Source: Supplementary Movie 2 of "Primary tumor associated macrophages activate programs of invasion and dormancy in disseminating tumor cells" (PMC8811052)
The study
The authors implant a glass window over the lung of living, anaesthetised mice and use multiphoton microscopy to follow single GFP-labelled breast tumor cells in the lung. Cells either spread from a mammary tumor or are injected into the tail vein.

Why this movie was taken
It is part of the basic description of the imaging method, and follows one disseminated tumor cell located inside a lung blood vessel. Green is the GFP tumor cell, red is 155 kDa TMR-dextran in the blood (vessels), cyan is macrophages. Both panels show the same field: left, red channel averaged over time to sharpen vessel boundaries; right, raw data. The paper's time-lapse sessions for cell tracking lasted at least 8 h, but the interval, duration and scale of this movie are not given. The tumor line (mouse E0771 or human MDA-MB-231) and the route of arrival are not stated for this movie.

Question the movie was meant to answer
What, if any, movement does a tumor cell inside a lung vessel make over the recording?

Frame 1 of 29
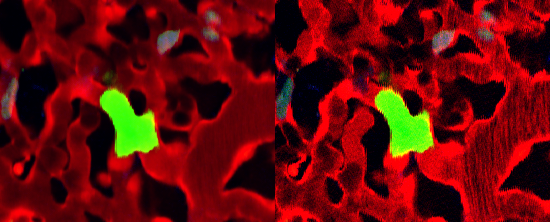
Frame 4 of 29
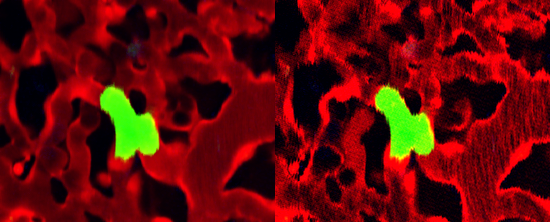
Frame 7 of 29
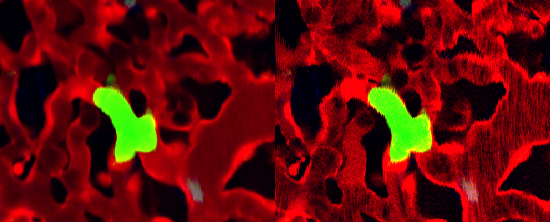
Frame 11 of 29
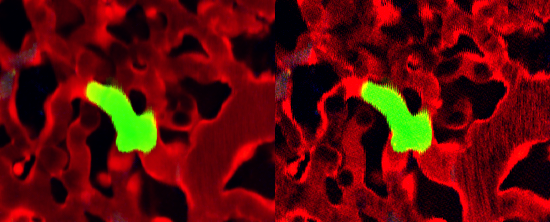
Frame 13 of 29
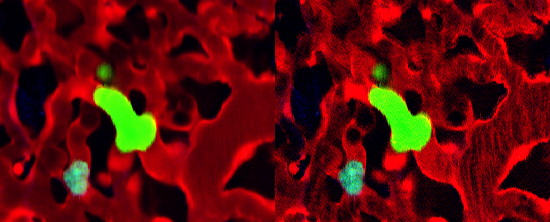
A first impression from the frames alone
A GFP-positive satellite repeatedly appears, swells and fades at nearly the same site. Seen: the body is faint in frames 1 and 7, distinct in frame 13, bright and round in frames 14-15, and dim in frames 16-18. It is nearly gone in frame 19, elongated in frame 20, weak in frames 21-22, a compact bright sphere in frame 23, and still visible in frames 24-25. Neighbouring vessels change little between frames 14 and 16, 18 and 19, or 22 and 23, so focus alone does not explain these steps. A dim tail on the tumor-cell side is visible in several frames. Inference: the tumor cell may have a process or large bleb in a second branch, mostly out of plane, that inflates and deflates in cycles. A loose fragment moving in depth is the main alternative. The single visible outline of the cell may therefore miss its most active part.

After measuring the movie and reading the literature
Lung-lodged tumor cell's green satellite flickers and drifts
In one tumor cell stuck in a lung vessel, a round green body beside it brightens and dims twice while stepping farther away, perhaps a lobe of the cell pushed outside the imaged slice, but a connection to the cell is not proved.

The tests that would settle this, a z-stack with a membrane marker and a bleach-and-refill of the green body, cannot be done on a single-plane movie. The test for a visible link to the cell came out weak. What follows concerns one cell.

A tumor cell wedged in a lung vessel has a second green body near the tip of its narrow arm. The first reader said it appears, swells and fades repeatedly at nearly one place. The flicker is real: two large peaks, frames 14-15 and 23-25, with near-zero signal in frames 3-6, 12 and 19. Peaks are clipped, so size and brightness cannot be parted. The fixed place is wrong. The body starts 3-5 px from the arm's shoulder, reaches 25 px, falls back to 17 and is 31 px out by frame 25. Brightness and position change together in 9 of 10 consecutive steps, and its near edge moves too, so it shifts rather than only inflates.

A lobe of the cell, joined through a neck outside the plane, fits best (about 50%). The body leaves from the shoulder and has a faint tail towards the cell. But a link exceeds 6% of the body's brightness only in frame 13 and is absent from about frame 17. A lobe that pinches off (20%) or a fragment free from the start (15%) therefore remain serious.

Tissue moving in depth (13%) would also couple brightness with position. Tissue change barely follows the body (r=0.09, p=0.08), while it agrees between image halves (0.66) and predicts a red spot under the cell (0.73); a third marker failed. Yet focus does drift, some red components follow the body in frames 13-25, and movement roughness follows it there too (rho 0.75), though not overall. The cell outline shrinks when the body appears but does not trade area with it frame by frame (rho -0.16). Filling, emptying and mechanism are untested.

Neither of the two other movies shows such a body; each follows one different cell.

The authors' Supplementary Fig. 1a shows it: faint at 2 h, bright with a tail at 4 h, dim at 6 h, absent at 8 h. The passages read do not describe it; Fig. 1 and Supplementary Fig. 2 do not show this cell. The nearest paper opened reports trapped tumor cells shedding pieces of this size in artificial capillaries. What is left as new is one live-lung case in which the body returns farther out. A modest lead.

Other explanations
1. Lobe that pinches off during the movie: about 20%. For: link weakens f13 to f17, signal jumps outward f25-27, shedding by trapped tumor cells is known. Against: link loss may be defocus; the late patch may be another object.
2. Fragment free from the start, moving in depth: about 15%. For: round, GFP only, about 9 um, whole body shifts including its near edge, link weak. Against: starts at the shoulder, tail faces the cell, remains beside the arm from f13 to f25.
3. Axial or breathing movement of an oblique, unchanging process: about 13%. For: predicts brightness with position; slow drift (red blob 105 to 18-33); roughness rho 0.75 in f13-25. Against: roughness rho -0.23, p=0.22 over all frames; focus test near zero with two of three controls working; tumor-cell edge sharpness does not follow it (rho -0.23, p=0.46). Local tilt not excluded.
4. Other GFP or autofluorescent cell: about 2%. Against: colour to f25, stepwise departure from the shoulder.

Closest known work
Nearest opened: PMC12376581 (passages): trapped tumor cells shed nucleus-free fragments of 1.17-11.32 um in capillary-sized bifurcations. Same: trapped cell, piece of similar size. Differs: microfluidic, within seconds, one-way loss. Left as new: in 1 cell in a live lung, a body that returns after vanishing and stands farther out the second time.
PMC8811052 (opened): same cell, body visible in Supp. Fig. 1a, not described or measured in the parts read.
PMC8849286 (passages): tumor cells in lung capillaries called static; blebbing reported with NK-induced death in vitro.
Not opened, abstract openings only: PMC11042361 (preprint of the shedding work), PMC6391022 (bleb inflation by cytoplasm inflow), PMC4632591 (blebs as oscillatory). Headley et al. 2016, cited for shedding in vivo, could not be opened.

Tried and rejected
Xy drift: at most 0.7 px. Macrophage: excluded by colour to f25. Repeated or spliced frames: neighbour correlation 0.75-0.90. Tail bias in the centroid: tested, the relation became stronger without the tail. My first bridge figures were too generous; replaced by a check. Red-channel components: rho 0.6-0.7 in f13-25 for three of five global components, the strongest 0.74; picked from ten, so not decisive, but they point to a focus share. Frame-by-frame mass exchange: not supported. Rhythm: two peaks only. Plasma around the body: red about equal inside and outside, uninformative.

